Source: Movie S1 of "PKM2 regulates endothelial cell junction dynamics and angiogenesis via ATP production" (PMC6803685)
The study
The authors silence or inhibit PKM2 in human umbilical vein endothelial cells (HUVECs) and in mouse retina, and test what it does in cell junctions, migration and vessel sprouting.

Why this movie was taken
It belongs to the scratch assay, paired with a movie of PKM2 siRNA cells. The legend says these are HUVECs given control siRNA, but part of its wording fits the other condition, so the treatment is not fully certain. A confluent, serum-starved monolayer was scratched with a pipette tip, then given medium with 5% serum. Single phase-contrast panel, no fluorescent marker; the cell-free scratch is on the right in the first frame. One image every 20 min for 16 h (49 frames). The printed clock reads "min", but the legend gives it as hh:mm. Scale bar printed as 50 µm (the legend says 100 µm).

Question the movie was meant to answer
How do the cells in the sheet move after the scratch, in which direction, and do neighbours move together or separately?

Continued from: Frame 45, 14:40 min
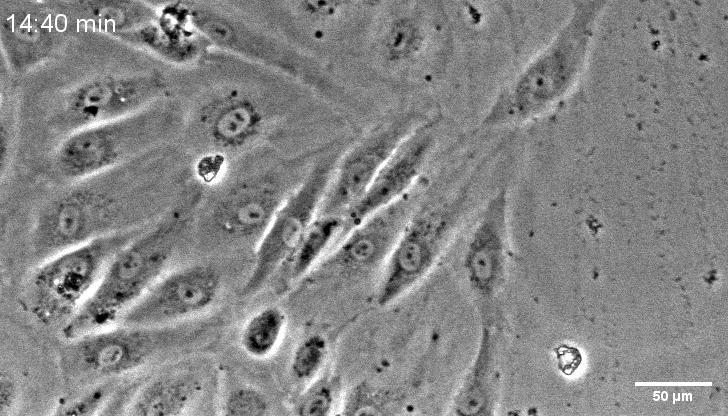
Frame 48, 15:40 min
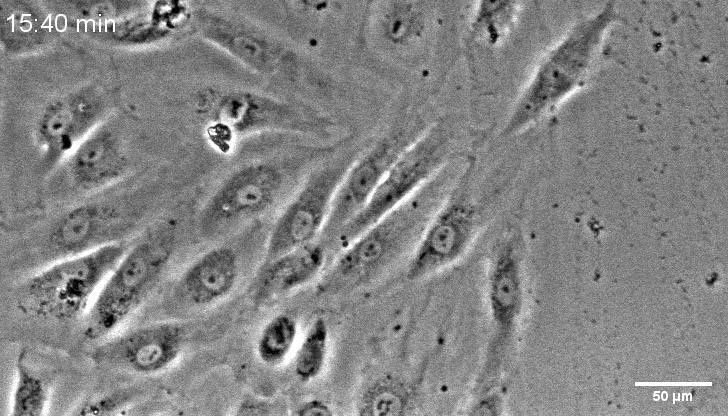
The lower edge still advances, but its two cells now diverge. Relative to the debris, the lower border cell's nucleus moves about 15 µm wound-ward and about 16 µm along the edge away from the leader, as its upper process draws back. Its parallel neighbour gains about 20 µm wound-ward and shifts toward the leader. They share an outward bias without moving as a unit, so their earlier joint advance was again temporary.

The leader's nucleus gains about 10 µm, mostly in the first 20 minutes, then stalls as its body narrows into a spindle. A thin tail runs from its rear to the sheet's flat margin at 15:00, so a rear attachment has probably re-formed, and the cell is probably contracting between front and rear adhesions.

Deeper cells are also active. An elongated cell near the top moves roughly 20 µm wound-ward, while another tapers toward the wound although its nucleus shifts only along the edge. In the cluster, the dark spindle re-spreads and slips backward.

The haloed cell partly flattens and shows an interphase-like nucleus before darkening again; its neighbour also flattens, then narrows. This favours reversible contraction over arrested mitosis or death.

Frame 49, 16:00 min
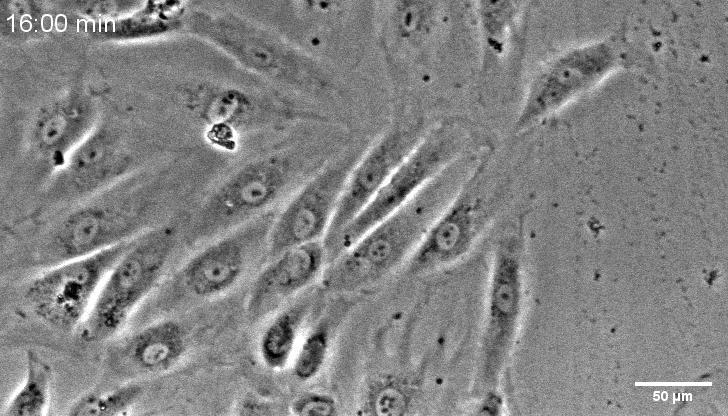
The leader is repolarising as the sheet makes its last small moves. Its long taper, pointing mostly along the edge, has collapsed by 16:00; the narrow spindle is now a shorter, broader body with a blunt front turned more toward the wound. Its nucleus gains about 7 µm wound-ward, consistent with front adhesions releasing so the body contracts and spreads on a new axis.

The lower pair still diverges: the border cell's nucleus slides about 6 µm along the edge away from the leader, while its parallel neighbour barely advances but extends its process about 13 µm toward the leader's tail, probably seeking contact. Deep in the sheet, one cell's wound-pointing taper flattens as its nucleus slips slightly back. The two compact cells persist, while the neighbour above flattens.

After 16 h the wound remains open. Cells share an outward bias and mostly keep contact, but coordination has been brief and local, and the topmost cell of the original border cluster now lies behind the lower pair. A single field cannot settle the uncertain treatment.

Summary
Endothelial cells bordering a wound extend lamellipodia, grip the matrix, contract and release their rears; in other work, VE-cadherin junctions transmit force between leaders and followers [PMC8110786]. Here the edge began moving by 00:40, and the upper border group advanced loosely together by 01:40. Deeper cells joined by 03:00, but neighbours soon slid past one another, some retreating.

One deep cell threaded forward, fastest from about 04:00, released a long tail by 08:20 and became the leading cell by 09:40. Its nucleus moved roughly 270 µm between 03:40 and 16:00 by the printed scale bar, which the nuclei, about 15 µm long on that scale, make likelier than the legend's value. Its advance then turned stop-and-go: it stretched, lost its rear tether at 14:00, regained a thin tail to the sheet by 15:00 and repolarised at 16:00. Meanwhile two original border cells gave up the edge: the topmost slid more than 130 µm along it and slipped back about 20 µm, and the broad one below slid back roughly 80 µm between 03:00 and 14:20. Flat cells filled vacated space from the side. The lower border pair advanced jointly only in brief episodes (10:40, 14:40). The wound stayed open at 16:00.

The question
The movie answers this partly. The sheet moves toward the wound overall, as its front does between 00:00 and 16:00, but cells also slide along the edge and retreat. Neighbours mostly keep contact while moving separately: 07:20 shows the future leader passing cells that slip backward, and 11:40 shows it ahead of the group. Joint movement was brief and local, clearest at 14:40. By 16:00 the leader's body stands well apart, although thin lamellae could still link it to the sheet. Phase contrast cannot show junctions or force. The treatment is probably control siRNA, since the sentence that casts doubt on it repeats the legend of the shikonin movie. Behaviour in one field cannot confirm this: in the paired PKM2-siRNA movie a border cell breaks free and roams the wound, but front cells also move well ahead of the sheet in the vehicle-treated movie, and the share of motion directed at the wound is similar in all three.

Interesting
1. The leading cell came from well behind the edge (03:40 to 11:40), while two cells that began at the edge ended inside the sheet. In epithelial wounds, leaders were instead chosen among margin cells by the pull of followers [PMC6110746]; in vessel sprouts, endothelial cells compete for the tip, and glycolysis helps them exchange places [PMC4961802]. Leadership here may depend on a cell's own motility rather than starting position. I am fairly sure of the paths, less of the cause. Mosaic nuclear labelling with Rac and ATP sensors could test whether future leaders differ beforehand.

2. Cells became more parallel, yet moved in opposite directions along shared axes (compare 00:00 with 11:40 and 16:00). An alignment index from 0 to 1 fell from about 0.4 to 0.2 in the first hours and rose to about 0.6 by 16:00, along an axis oblique to the wound. They may share alignment without sharing front-rear polarity. The alignment is moderately certain in this one field. Measuring orientation and velocity correlations across fields, with Golgi and VE-cadherin labels, before and after blocking VE-cadherin, would test this.

3. Several cells narrowed or rounded, then re-spread without visibly dividing. One was dark and narrow at about 11:00, re-spread by 12:40, rounded with a halo at 13:20 and partly flattened by 15:40. This could be cyclic contraction or local crowding. Reversibility is fairly certain, but the mechanism is a guess. Myosin and actin reporters with ROCK inhibition, plus cell-cycle and caspase reporters, would distinguish contraction from mitotic rounding or early death.

